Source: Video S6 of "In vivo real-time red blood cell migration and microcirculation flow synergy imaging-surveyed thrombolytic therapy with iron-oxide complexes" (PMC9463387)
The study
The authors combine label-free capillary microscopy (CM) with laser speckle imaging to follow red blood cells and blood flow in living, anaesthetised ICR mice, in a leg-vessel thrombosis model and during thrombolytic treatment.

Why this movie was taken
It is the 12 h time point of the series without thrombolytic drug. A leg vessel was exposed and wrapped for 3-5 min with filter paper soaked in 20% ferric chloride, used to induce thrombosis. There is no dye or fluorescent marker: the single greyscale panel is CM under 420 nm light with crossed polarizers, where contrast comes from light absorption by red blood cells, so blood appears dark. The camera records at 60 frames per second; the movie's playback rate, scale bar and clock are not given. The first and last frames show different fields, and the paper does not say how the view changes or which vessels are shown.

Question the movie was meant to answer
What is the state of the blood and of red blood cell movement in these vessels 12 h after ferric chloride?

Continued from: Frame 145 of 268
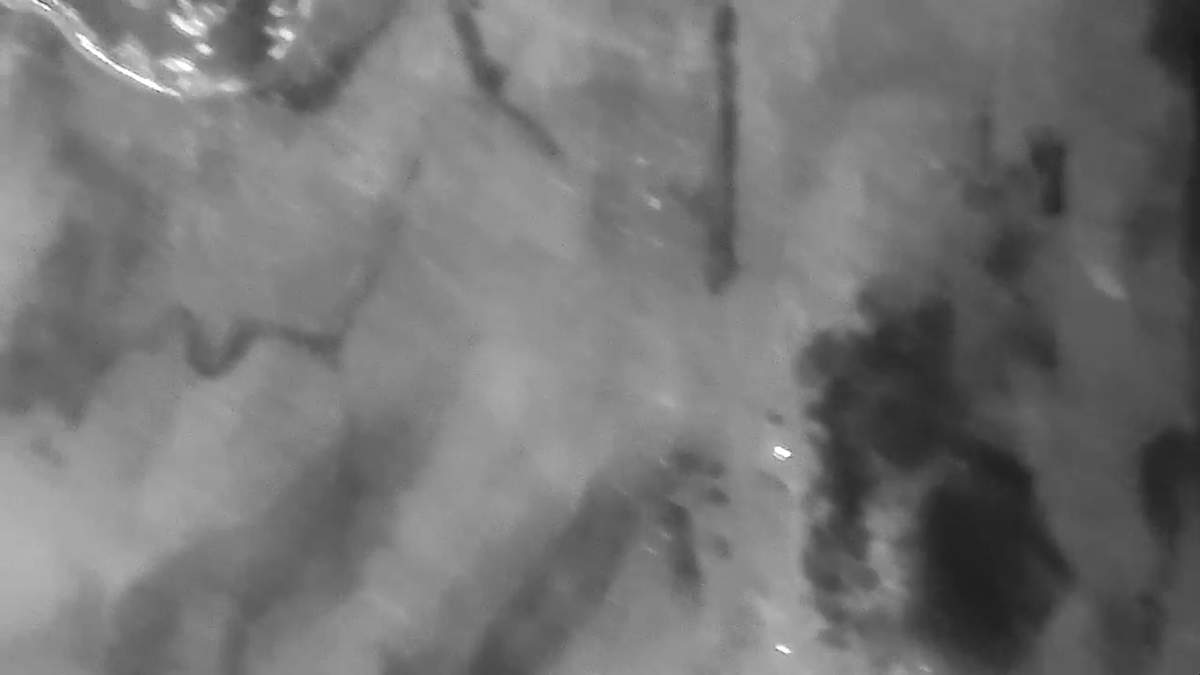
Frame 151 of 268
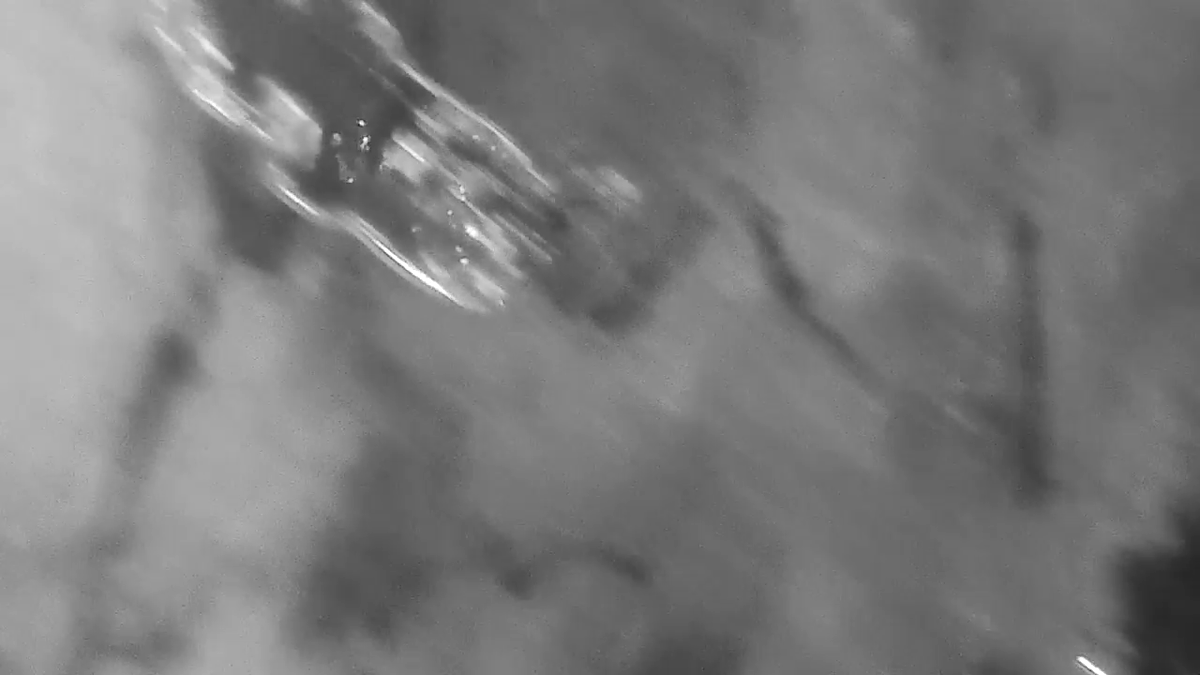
The red cells in the small vessels are still held in place, and this fast diagonal slide shows it by what does not change. The plug, the oblique column beside it and the kinked thin file all travel together, keeping their spacing and ends, so the movement belongs to the tissue and not to blood. The plug's blunt head is back in view, and the gap beyond it has not visibly filled.

The oblique column stays distinct because it lies almost along the slide, whereas the kinked vessel's rising limb, which crosses it, blurs away; that is not red cell loss.

Near the pale tissue at the far side, a newly exposed, narrow dark band carries a local swelling. It is probably another small vessel with uneven red cell packing, though a deeper vessel or a tissue fold is possible, and I see no streaming along it. The pooled blood is leaving the view, so its state is not retested.

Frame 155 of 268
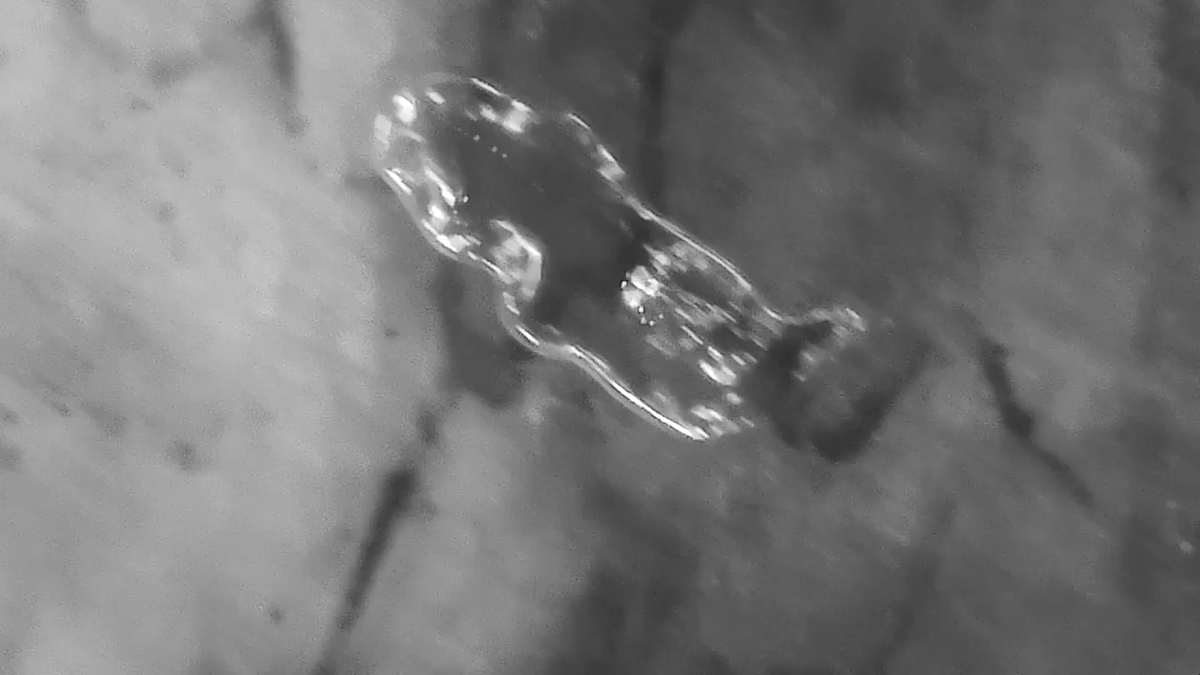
The red cells near the pale tissue are also held in place, and sharper focus now supports calling the dark band a small vessel. Its swelling becomes a spindle of packed red cells, with a thin neck on one side and a long, fine taper on the other. That outline fits uneven packing in a stalled vessel better than a tissue fold, though a change in vessel depth could mimic it. The oblique column likewise shows a dark lump partway along, with a thinner strand beyond. Spindle and lump shift almost equally with the tissue, so neither clump advances measurably, although this lasts only four frames.

The slide also exposes a short column ending abruptly in the pale tissue, surrounded by scattered dark specks. These may be small clusters of leaked or trapped red cells, or vessels seen end-on. Surface glare hides the tissue between the columns, so their continuity there cannot be judged. The original plug has left the view and is not retested.

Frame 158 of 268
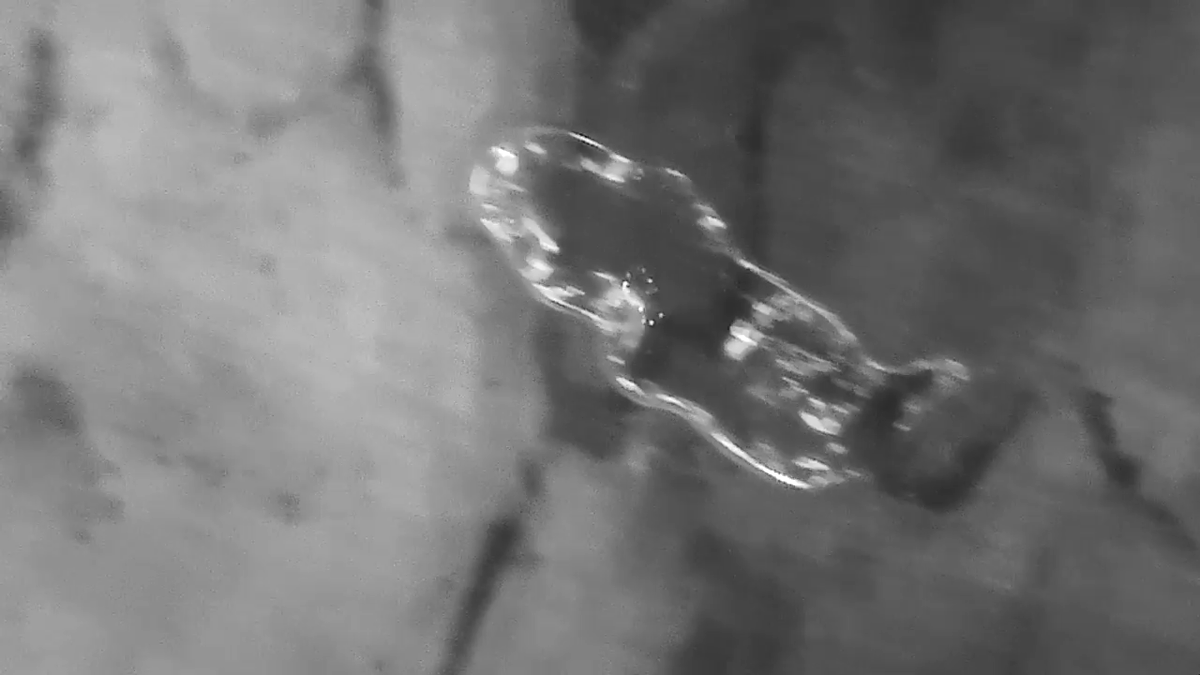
The red cells in these small vessels remain stalled. The spindle and the lump in the oblique column move with the tissue and keep their spacing, so neither clump has advanced along its vessel. The dark specks in the pale tissue keep their places too. Cells circulating through vessels seen end-on would probably make the specks flicker, so small leaked or trapped red cell clusters are more likely, though three frames are a weak test. The ring of tiny bright points stays fixed in the view, so it is optical and not moving blood.

The short column in the pale tissue now looks like part of a small branching network: it extends further up, and a faint, curved side branch appears to meet it above its abrupt lower end. Red cells probably stop just past this junction, unless the vessel dips out of focus. Beyond it, a blotchy dark band and a diffuse patch come into view, perhaps another unevenly filled vessel and leaked or deeper blood, but motion blur prevents a firm reading.

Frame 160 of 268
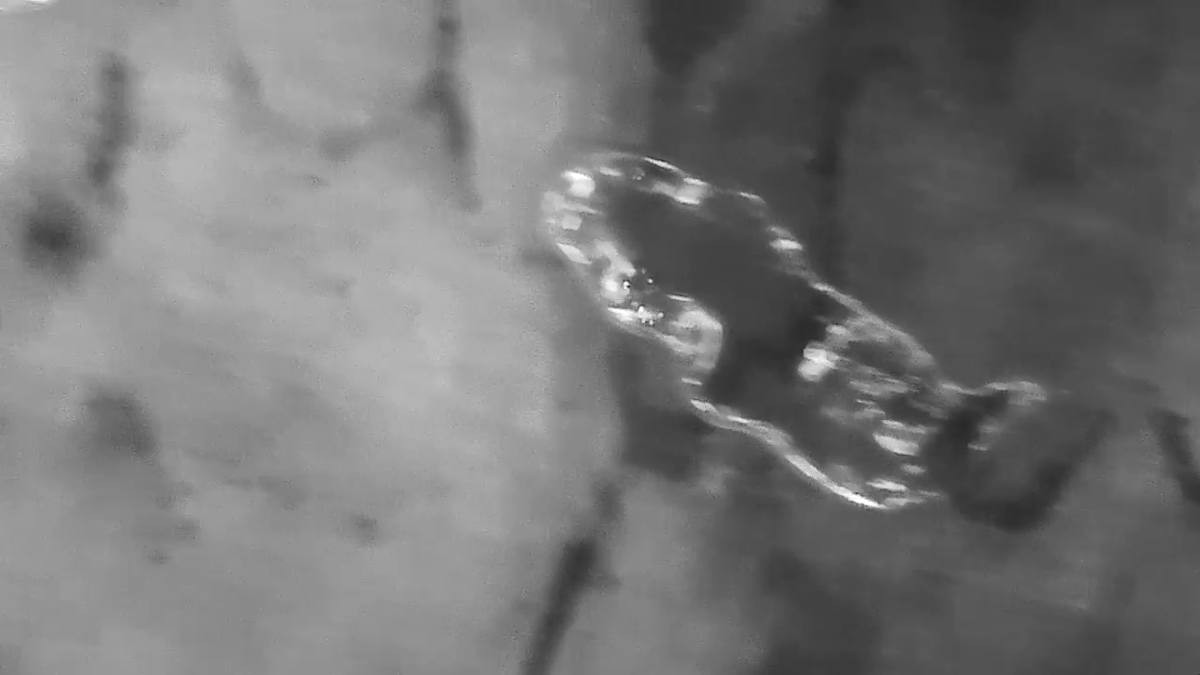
The red cells in the pale tissue's small vessels show no advance. The branched column keeps its abrupt lower end and the faint curved branch still meets it at the same point, while the oblique column's lump and the part of the spindle still in view shift with them. Two frames are too few to exclude slow creep, so this extends the stalled pattern without strengthening it much.

Newly exposed tissue clarifies the last note: the blotchy band is a short, uneven column roughly parallel to the branched one, with a separate, rounded dark spot beside its lower end. The column probably holds clumped red cells, with cell-poor plasma or a dip out of focus where it stops. The spot's soft edge would fit a small pool of leaked blood, or a vessel turning down into the tissue. The diffuse patch further along keeps its blurred outline, so leaked and deeper blood remain equally possible there.

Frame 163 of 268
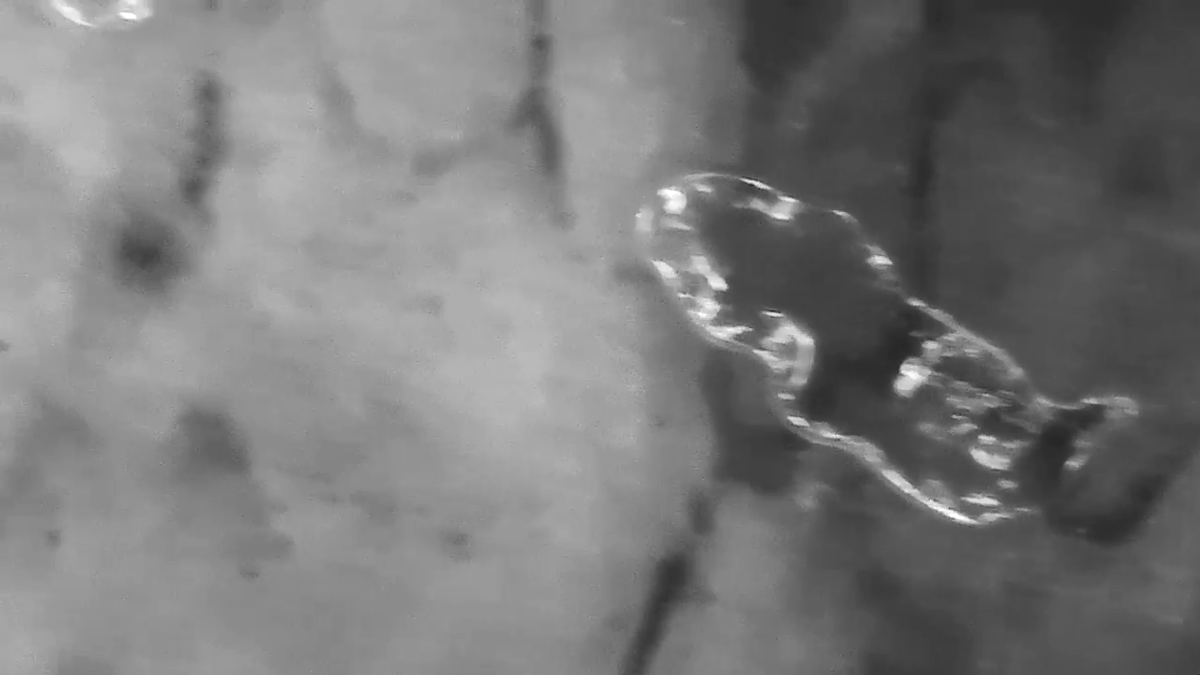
The red cells in the pale tissue's vessels stay trapped, and the slowing slide now shows how they are packed. The short, uneven column beside the branched one resolves into a row of small clumps, like beads, which keep their order and spacing from the rounded spot as the tissue shifts. Circulating cells would be expected to rearrange such beads, so they are probably red cell aggregates separated by cell-poor plasma or fibrin, although a tightly coiled vessel could look similar.

The curved branch also looks interrupted, with a faint outer piece separated by a pale gap from the piece that meets the branched column. Red cells are darkest near that junction, and the column's lower end still stops abruptly.

The rounded spot has a dark centre and soft margin, which leaves leaked blood or a downturning vessel equally possible. A second diffuse patch enters beside the first, suggesting more leaked or deeper blood.

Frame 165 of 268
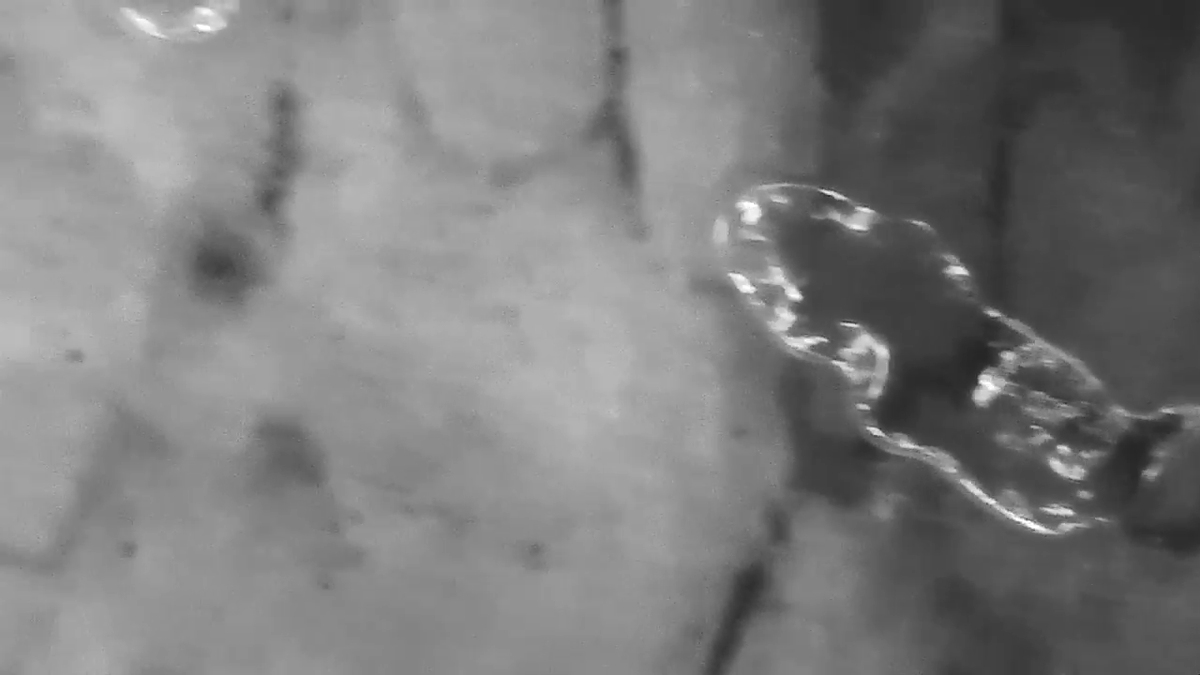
The red cells in the pale tissue's vessels remain trapped. The beaded clumps, the rounded spot, the branched column's abrupt lower end and the oblique column's lump all shift together with the tissue, without measurable change in their spacing. The beads look sharper and keep their order, which supports stationary aggregates, but two frames cannot exclude slow creep.

The useful new evidence concerns the diffuse patches. A faint, thin line now comes into view, bending sharply and rising to meet the outer patch, while the inner patch trails a weak streak of its own. The outer patch is therefore more likely part of a small, angular vessel, either deeper or sparsely filled with red cells, which makes my earlier suggestion of leaked blood less likely there. Blood leaking from that vessel could still contribute to its soft edge. No red cells can be followed along the line, so whether it carries flow is unknown.

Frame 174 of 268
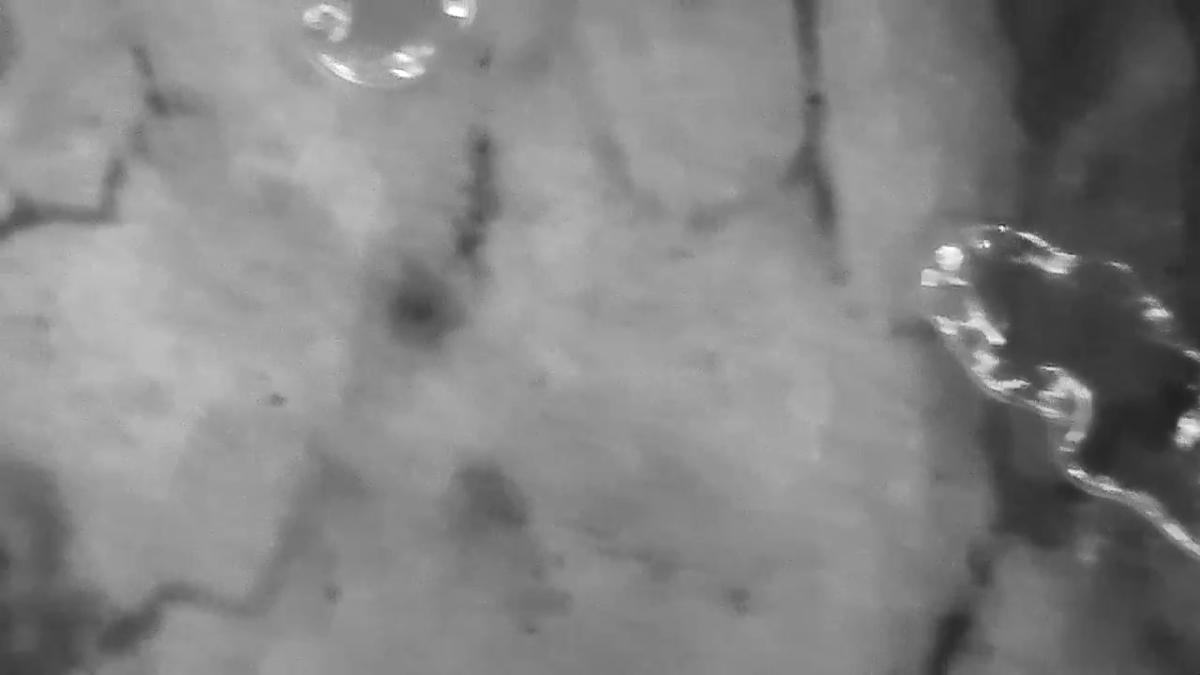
The red cells in the pale tissue's small vessels remain trapped. The beads, rounded spot, branched column's lower end and both patches shift together with the tissue at unchanged spacing, and no gap closes.

More of the angular vessel is now exposed. Its red cell column runs through two sharp bends, thickening toward a mottled dark area that could be pooled blood, a larger vessel or shaded muscle. Traced the other way, it passes through the outer patch, and a very faint streak seems to lead on toward the rounded spot and beads. These may therefore be one vessel weaving in depth, which makes leaked blood less likely for the spot and means depth, not only clumping, could create some apparent gaps.

A second angular vessel, with a short side branch, holds a nearly continuous red cell file, so interruption is uneven here too. I see no advance along it, but it has been in view for only a few frames.

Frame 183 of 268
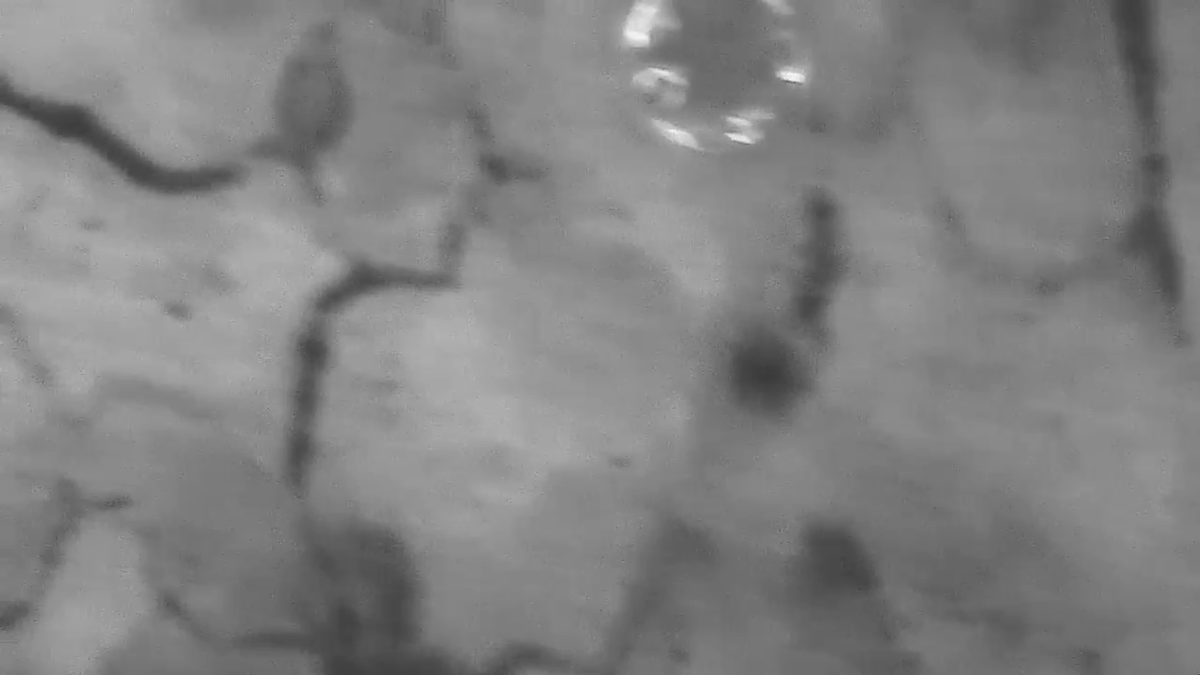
The red cells in this network remain trapped: beads, rounded spot, branched column and both angular vessels shift together with the tissue, and their spacing does not measurably change. The second angular vessel now shows how its blood is distributed. Its main limb is packed with red cells and bears a small swelling, which keeps its place below the bend, then the file fades just above the mottled dark area.

Another fine, curved vessel reaches that area from the far side, and the first angular vessel leads there too. This convergence makes a blood-filled collecting vessel, or blood pooled around one, more likely than the shaded muscle I considered earlier.

A thicker, dark column also enters and stops bluntly; only a faint strand lies between its end and a grey, leaf-shaped body. That body could be a distended segment or a small pool of blood, or another tissue structure. The abrupt stop fits a red cell plug beside cell-poor plasma or fibrin, unless the vessel dips out of focus. The stop travels with the tissue, without visible advance, in its few frames so far.

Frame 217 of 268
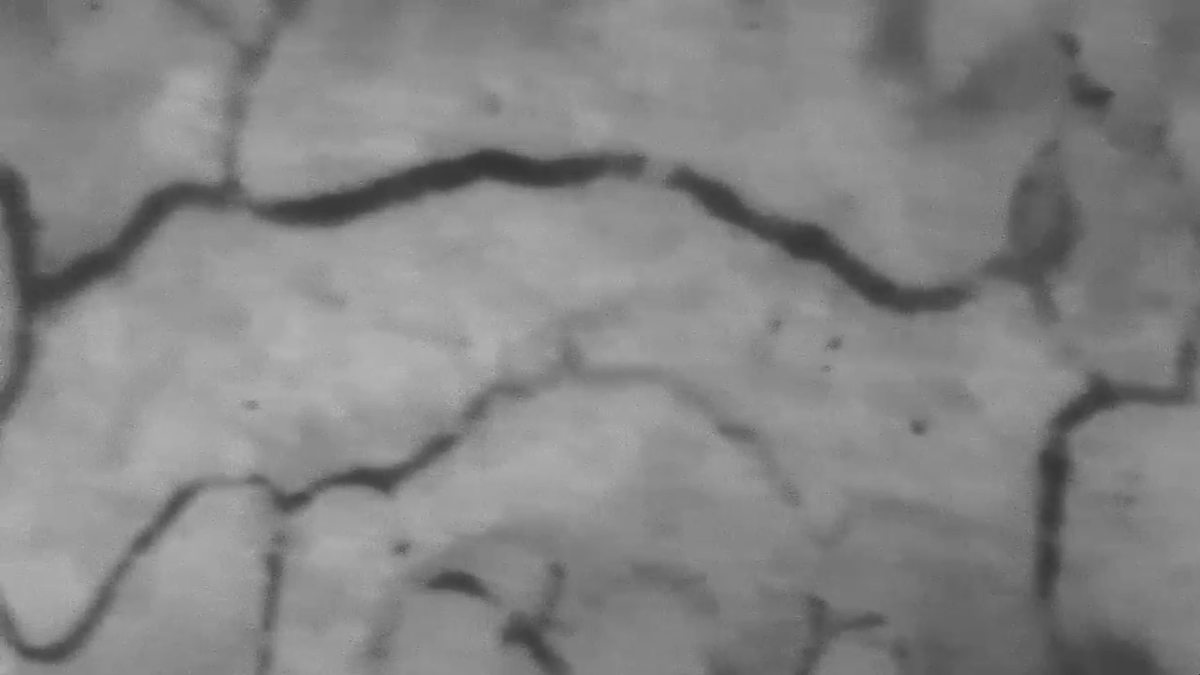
Red cells remain trapped across a wider branching network, and the clearest evidence yet is a fixed gap. The thick column that stopped bluntly near the leaf-shaped body proves to be the end of a long, densely packed vessel, broken midway by a short pale break. As the tissue slides, this break neither closes nor moves relative to the swelling beside it. A plasma gap carried by flow would travel along the vessel, so cell-poor plasma, platelets or fibrin probably sit between stationary red cell plugs, although a local constriction could look similar.

Further along, the column narrows at a faint side branch, then joins another packed vessel. Stalled cells thus reach across junctions, but the branch itself holds few. A finer neighbouring vessel is packed in one stretch and pale along its arch, and this uneven filling also keeps its place.

The leaf-shaped body shows a darker rim and stalk-like connections, making a distended, sparsely filled vessel segment more likely than a simple pool.

